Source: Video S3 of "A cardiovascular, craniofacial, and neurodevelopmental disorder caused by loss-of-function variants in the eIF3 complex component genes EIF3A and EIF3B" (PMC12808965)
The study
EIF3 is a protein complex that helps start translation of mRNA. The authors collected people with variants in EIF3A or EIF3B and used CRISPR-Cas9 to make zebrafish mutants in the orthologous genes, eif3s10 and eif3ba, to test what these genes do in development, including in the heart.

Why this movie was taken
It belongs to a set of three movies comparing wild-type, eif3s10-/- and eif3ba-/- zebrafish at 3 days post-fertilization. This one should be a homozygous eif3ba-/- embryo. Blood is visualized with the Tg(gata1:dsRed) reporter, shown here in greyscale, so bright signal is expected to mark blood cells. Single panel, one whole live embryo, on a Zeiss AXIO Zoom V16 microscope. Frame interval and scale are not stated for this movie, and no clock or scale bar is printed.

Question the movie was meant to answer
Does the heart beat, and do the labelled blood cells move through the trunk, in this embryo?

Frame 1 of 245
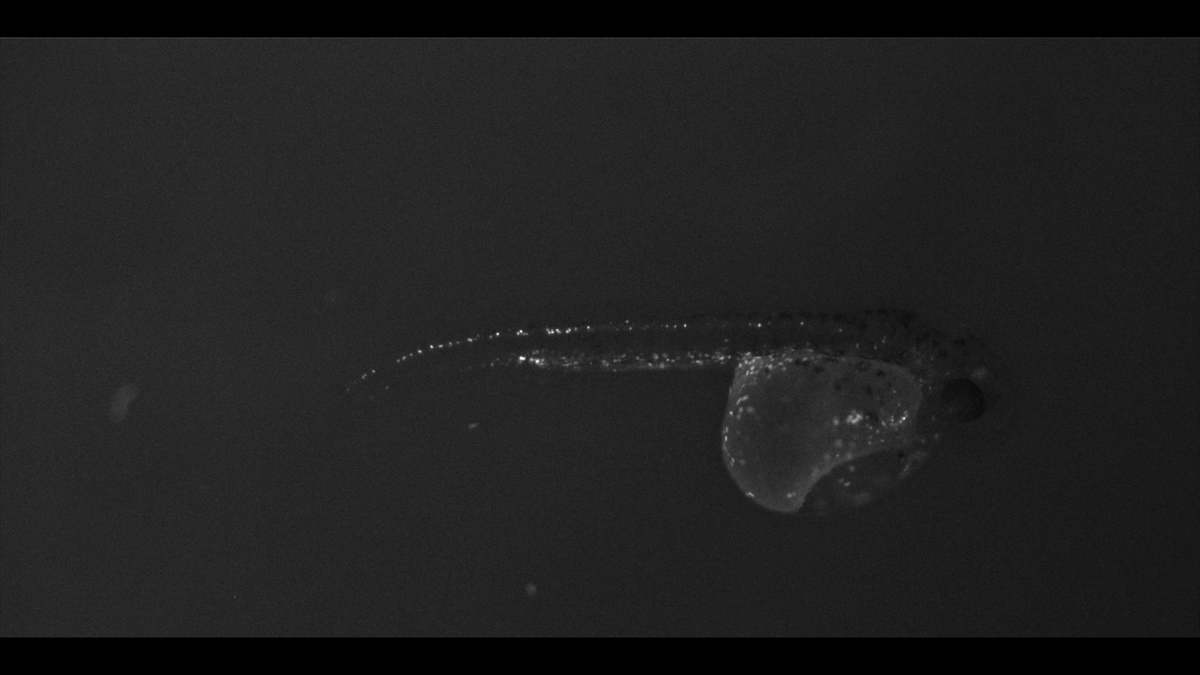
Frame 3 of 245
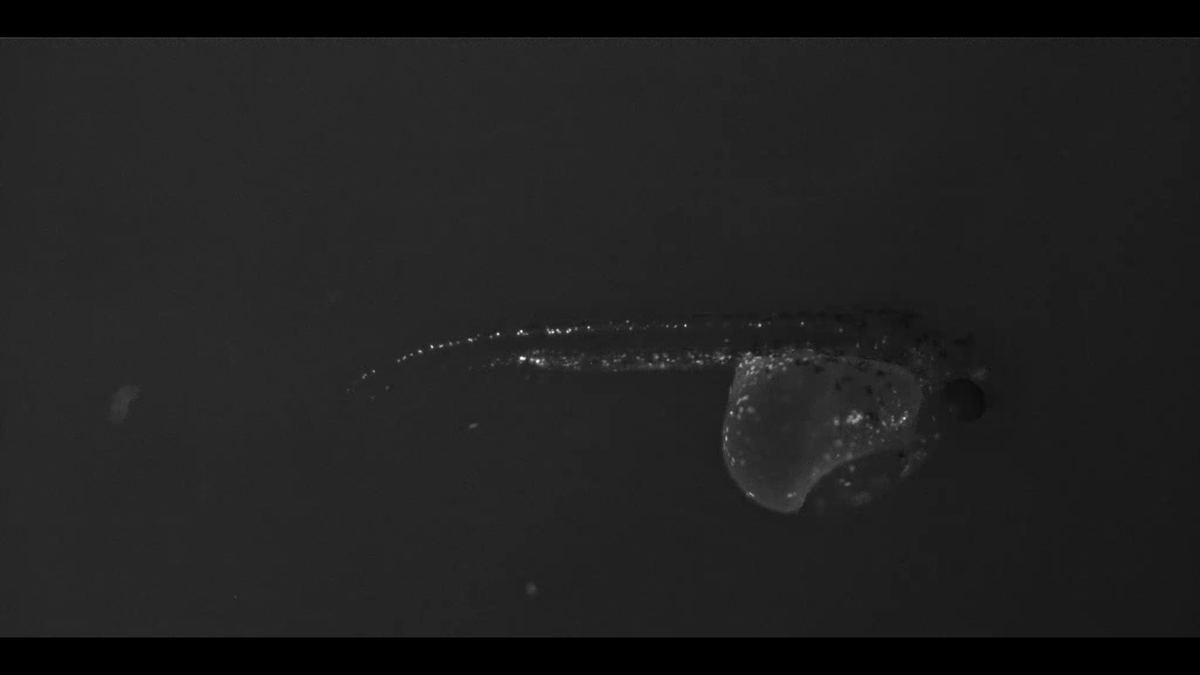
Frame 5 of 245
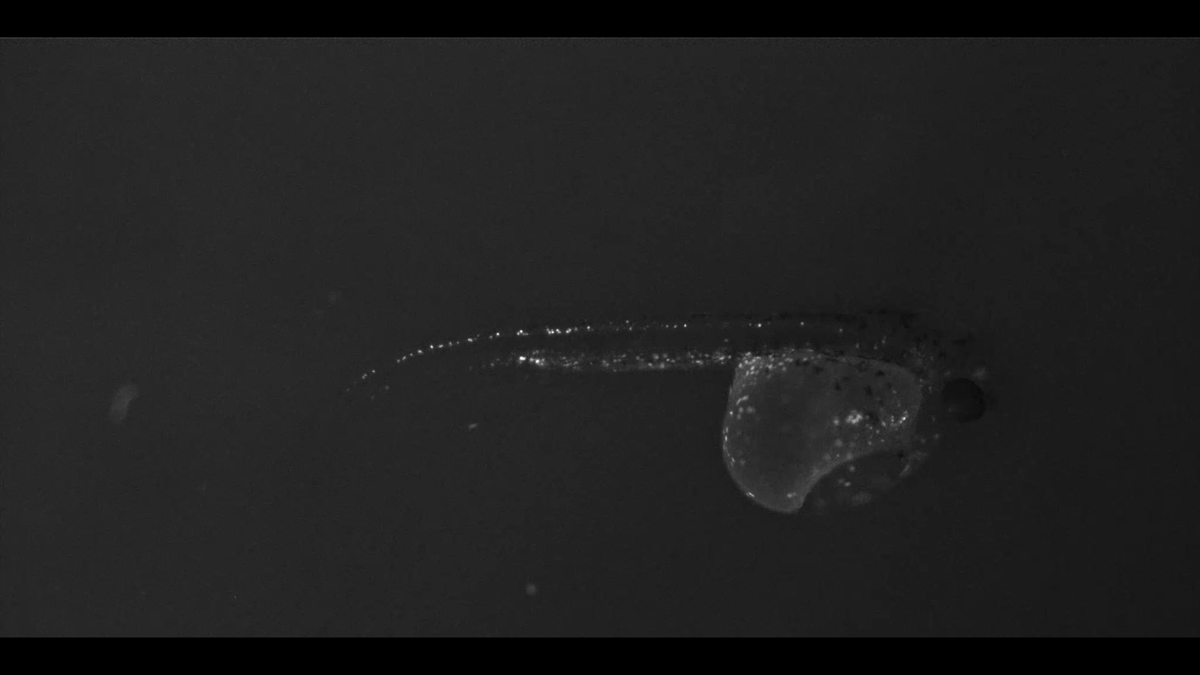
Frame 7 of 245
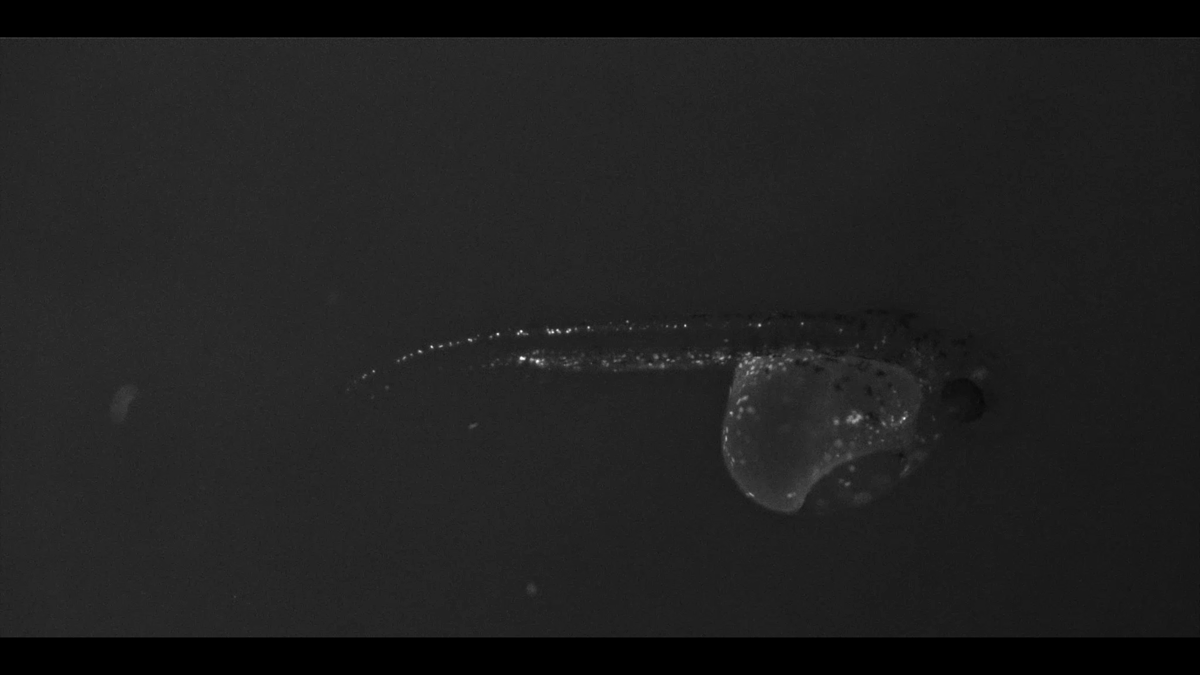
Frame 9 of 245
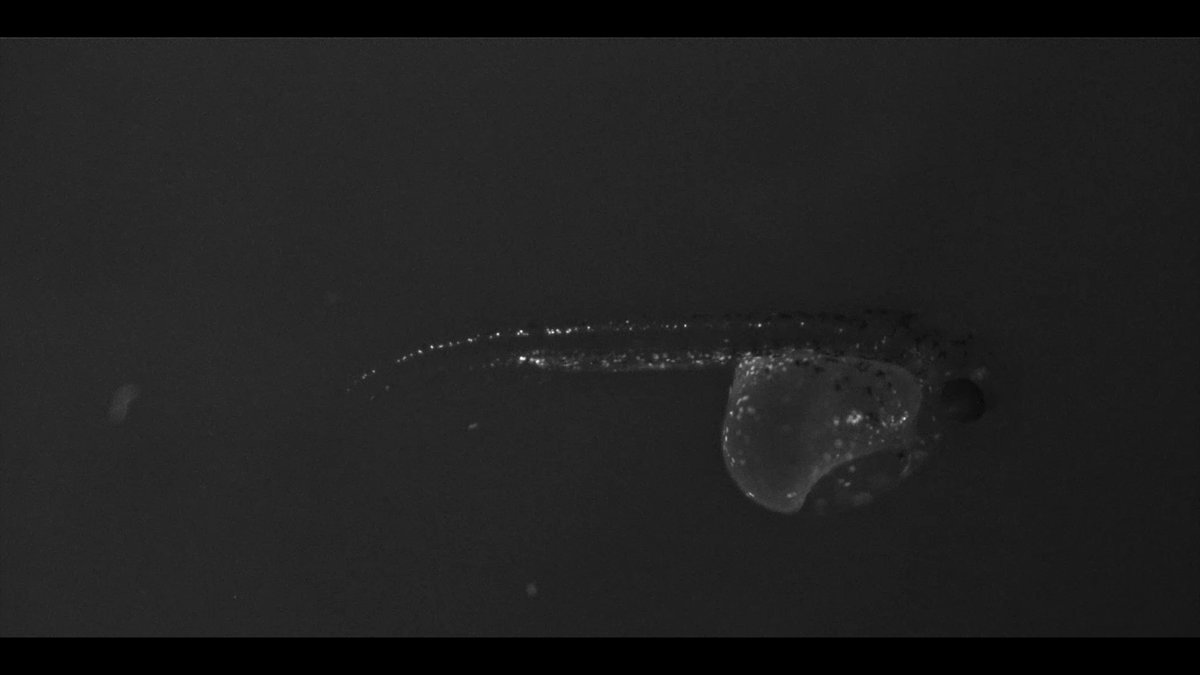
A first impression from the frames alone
Labelled cells line the rear yolk surface, away from the expected venous return route. Cells crowd where the trunk meets the yolk and form a sparse line down its rear edge, and they stay there in all sampled frames. In normal larvae at this age, venous blood crosses the front side of the yolk to the atrium, and subintestinal vessels cover only its upper flank. Cells down the rear edge may have spread there at an earlier stage and never been collected, leaked from vessels, or occupy an abnormally broad vein (inference). This could record when circulation failed.

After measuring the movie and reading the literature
Rear yolk spots also occur in normal fish
Bright spots line the rear of one mutant's yolk and never move, but one wild-type fish with vigorous blood flow has a similar number of fainter stationary spots there, so the spots may well be skin or pigment cells and are not evidence of blood stranded when circulation failed.

The deciding tests are missing: no non-transgenic embryo in this channel, no endothelial or pigment marker, no earlier time points, and one embryo per genotype. What follows is what the three trunk movies show.

The first reader saw labelled cells at the upper rear corner of the yolk and down its rear edge in a presumed eif3ba mutant, and suggested stranded blood. The spots are real. They hold their places at frames 1, 82, 163 and 245, and 42 of 42 detected rear spots persist after drift correction. Motion is detectable elsewhere: the heart region beats about every 20 frames, and front-yolk cells share that peak weakly.

The interpretation meets its own refutation test in number. In wild type, blood sweeps down the front yolk, yet 21 stationary spots lie on the lower rear yolk, against 20 in the main movie and 15 in eif3s10-/-. Stationary rear spots therefore do not need failed venous return. In eif3s10-/- they continue along the edema wall, as skin cells would.

It is not met in brightness. The main movie's lower rear spots have about twice the raw contrast of those in either other movie. Gain is unmatched, so this may be exposure, or the cells may differ.

Two features make blood identity doubtful here. Spots as bright as the rear ones form a row along the dorsal body edge, where larval iridophores also lie, and the beating heart region is dim. Against pigment, the yolk iridophore stripe forms only at 4-5 dpf, and the Methods report PTU, although melanophores are visible. Skin or pigment identity is inference.

The corner is where blood remains most plausible: 22 spots, against 8 and 10, joined to the ventral trunk band. Stalled blood there would be ordinary, since the paper reports failed circulation and heg1 mutants accumulate red cells in the posterior cardinal vein.

The source figures viewed (3 and 4) and the supplement text searched do not show this pattern. I put surface signal at about 50%, stalled venous blood mainly at the corner at about 33%, and blood stranded down the rear yolk at about 12%. The count of lower rear spots is not specific to the mutant; their cause is untested. Imaging a non-transgenic sibling, or gata1:dsRed with kdrl:GFP at matched gain, would settle it.

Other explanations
(a) Stalled blood in the cardinal vein or adjoining yolk vessels makes up much of the dense corner, with mixed cells lower: about 33%. For: 22 corner spots vs 8 and 10; continuous with the ventral trunk band; circulation failure is reported. Against: view and focus differ between embryos; the band could be pigment; no vessel marker. (b) Blood stranded down the rear yolk early, leaked, or in an abnormally wide vein (first reader): about 12%. For: static, and brighter than wild-type spots. Against: similar number of static rear spots in wild type; endothelium, leakage and timing all untested. (c) Drift, compression or repeated frames: about 2%. The rest is unexplained.

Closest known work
Nearest: PMC7696531 (opened passages), zebrafish heg1 mutant: poor circulation, edema, red cells accumulating in heart, posterior cardinal vein and tail vein. Same: stalled blood with a failing heart. Different: gene, red-cell stain used, no rear-yolk line in passages read. PMC3711038 (opened passages): larval iridophores in dorsal and ventral trunk positions, yolk stripe at 4-5 dpf. Same: position of the non-yolk rows. Different: no dsRed-channel signal reported in passages read. PMC6889351 (opened passages): rpl10a loss gives edema, small eyes and anaemia; no comparable spot pattern in passages read. PMC3825550 opened, no match. Left as new: only a denser corner in one embryo, with cell identity unknown.

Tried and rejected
Beat-linked motion of rear spots: no dominant rhythm (top peak at most 20% of power, not at the heart period). Rear signal in the raw std map was mostly drift and largely vanished on registration, with small residues at some rear spots. First dorsal-row count (106) included the frame border; redone as 31 + 18. Spot size against red-cell size not decisive (no scale, blur). Heart movie as a no-dsRed control unusable. Searches for gata1:dsRed skin signal and yolk pooling gave no direct match.

